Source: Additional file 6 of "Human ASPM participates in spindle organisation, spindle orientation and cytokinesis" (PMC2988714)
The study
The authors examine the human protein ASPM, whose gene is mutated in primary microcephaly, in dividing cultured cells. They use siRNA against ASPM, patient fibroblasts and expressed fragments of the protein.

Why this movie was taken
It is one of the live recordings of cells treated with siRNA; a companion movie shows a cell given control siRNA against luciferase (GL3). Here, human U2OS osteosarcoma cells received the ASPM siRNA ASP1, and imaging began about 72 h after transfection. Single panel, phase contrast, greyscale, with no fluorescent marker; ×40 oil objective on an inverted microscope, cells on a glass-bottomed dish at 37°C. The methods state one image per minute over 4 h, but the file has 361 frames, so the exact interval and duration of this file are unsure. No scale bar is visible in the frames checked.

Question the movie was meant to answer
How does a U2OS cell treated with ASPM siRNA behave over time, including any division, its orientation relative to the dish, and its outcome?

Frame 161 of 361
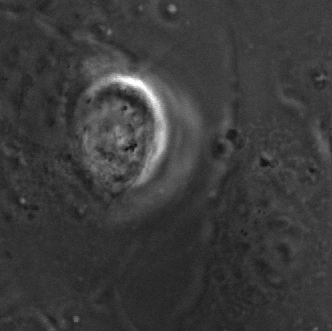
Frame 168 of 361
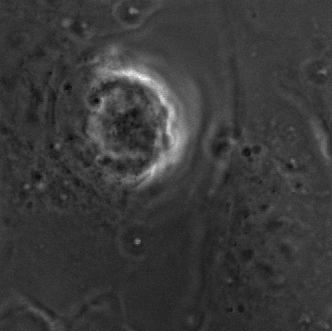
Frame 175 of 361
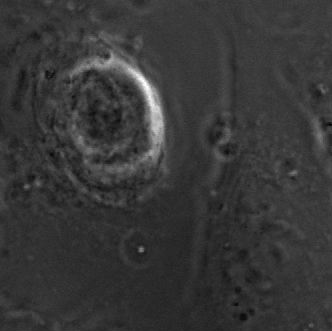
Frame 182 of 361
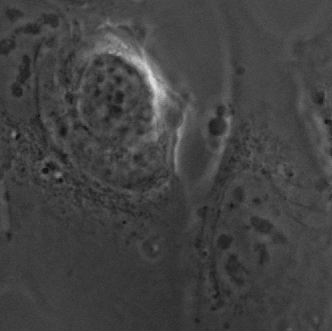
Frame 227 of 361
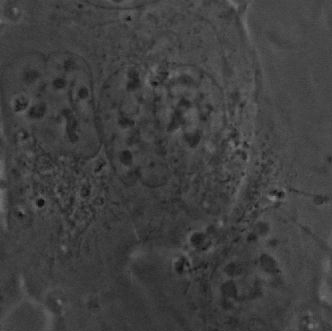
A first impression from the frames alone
One half flattens while the other stays tall, so the supposed binucleate cell may be two stacked daughters. Seen: by frame 206 the lower, neighbour-facing part is flat, with visible internal bodies and its own margin. Above it sits a round, still-haloed domain with a nearly complete outline, including an edge on the side facing the flat part. Both are flat by 217 to 227. Inference: a single binucleate cell might be expected to flatten as one dome, whereas this looks like one daughter resting on and partly over the other. This weakens the favoured failed-cytokinesis reading and would turn the outcome into a vertical but completed division. A single cell thick only over its upper nucleus remains possible.

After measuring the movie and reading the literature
Stacked halves flatten in turn; separation remains unproven
After an upright division, the lower half of one ASPM-depleted cell flattens before the upper half, but the film cannot show whether the result is one cell with two nuclei or two daughter cells.

No test available here can show whether a membrane lies between the two nuclei; two substitutes, a seam measure and co-movement, failed to decide. What follows concerns one cell.

The staggered flattening is real. The metaphase rosette is seen end-on at frame 140, and two offset outlines follow, as expected of an upright division. From about 168 to 180 a small haloed ball rests on a wider, flatter base, so stacking starts before the interval the reader named. By 206 the lower left part is flat and a round haloed domain remains to the upper right; its halo is nearly gone by 217.

The inner edge of that domain is a dark line with granules. Registered on the upper nucleolus, it can be followed into the left envelope of the right-hand nucleus; the automatic trace held in 24 of 28 frames. A second membrane is therefore not needed: a thick cell over its upper nucleus would look the same. Nor is one excluded, since a small daughter's membrane could hug its nucleus. Just before, at 188-198, the cell looks like one broad dome. Afterwards both nuclei stay near each other in one visible outline to the end.

Control daughters keep a bright seam, which this cell lacks. But plainly separate neighbours in this movie also meet without one, and the two nuclei move together no better than the upper nucleus and an outside neighbour. Both results weaken the one-cell reading. I put a binucleate cell at about 62% and two separate or bridged daughters at about 33%; this is inference.

The paper already reports most of this. Figure 4A marks upper and lower daughters in this cell, names the furrow parallel to the dish and calls the outcome binucleate. The text says upper daughters often land and finish dividing, and scores 27 of 36 vertical ASP1 divisions as failures. The figure omits the landing stage and about 130 later frames. I found no stated membrane test for live calls in the passages read. Uneven landing of daughters is also reported after ASK1 knockdown, and a review records disagreement about cytokinesis failure after ASPM loss.

What remains is a small caution about this example. Neither other movie holds a vertical division, so repetition and the role of ASPM are untested here. A membrane marker with z-stacks, plus photoactivation of a soluble protein on one side, would settle it.

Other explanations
1. Two daughters, complete or still joined by a bridge, the upper one settling beside and partly over the lower: about 33%. For: distinct stacked outlines at 168-180; dark granules persisting in the cleft (182-223), which could be a midbody or just vesicles (untested); the authors say upper daughters often land and complete cytokinesis; seam and co-movement tests do not exclude it. Against: no internal margin seen; common outline and organelle cloud; nuclei stay next to each other, 84-104 px between tracked points over 270-340.
2. Focus or display artefact making a false edge: under 5%. The edge persists for over ten frames and follows a nucleolus.
Cause: whether ASPM loss produced this outcome is untested by one cell; in the paper's counts, vertical divisions failed in 5 of 13 control and 27 of 36 ASP1 cells.

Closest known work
Nearest is PMC2988714 (opened): the same cell, with upper and lower daughters described and failure assigned. Left as new is only the description of the 200-227 edge and the caution that phase contrast does not settle the outcome.
PMC5048754 (passages read): ASK1 knockdown in HeLa gives misoriented spindles, prolonged telophase/cytokinesis and uneven timing of daughter adhesion, the same staggered landing; different gene and cell line.
PMC10047693 (passages read): review noting cytokinesis failure after ASPM loss in this U2OS study, none described in another U2OS study and none in HCT116 knockouts; does not re-examine the movie.
PMC4949487 (passages read): adhesions, furrow asymmetry and modest spindle tilt in HeLa.
PMC5438690 (one passage read): failed cytokinesis giving binucleate cells in spheroids.
PMC6855566 (passages read): MYO5B loss tilts spindles and leaves cells on top of the monolayer.

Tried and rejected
Ridge length gave about 120 px nearly everywhere and did not discriminate.
A brightest-path measure gave 6.4-9.9 MAD for the control seam (7 of 7 frames) and 4.9-7.8 for this cell's outer margin (4 of 4), against 3.2-4.2 for its internuclear gap (11 of 11) and 3.4-4.3 for the S7 binucleate gap (2 of 2). Known separate cells in the same movie then gave 1.8-4.6 (left neighbour, 7 frames) and 3.4-4.1 (upper neighbour, 5 frames). A missing bright seam does not prove continuity, and that argument was withdrawn.
Co-movement, frames 270-340: relative five-frame movement was 9.18 px for the two nuclei, 9.13 for upper nucleus and left neighbour, 9.86 for upper nucleus and upper neighbour, 10.7 for lower nucleus and left neighbour. No support for shared cytoplasm; tracking of both neighbours was also poor at times (lowest match 0.30 and 0.19).
Circle fits are rough, the fit at 212 is wrong, and before 182 the circle often lies outside the inner ring; loss of the inner outline rests on the images.

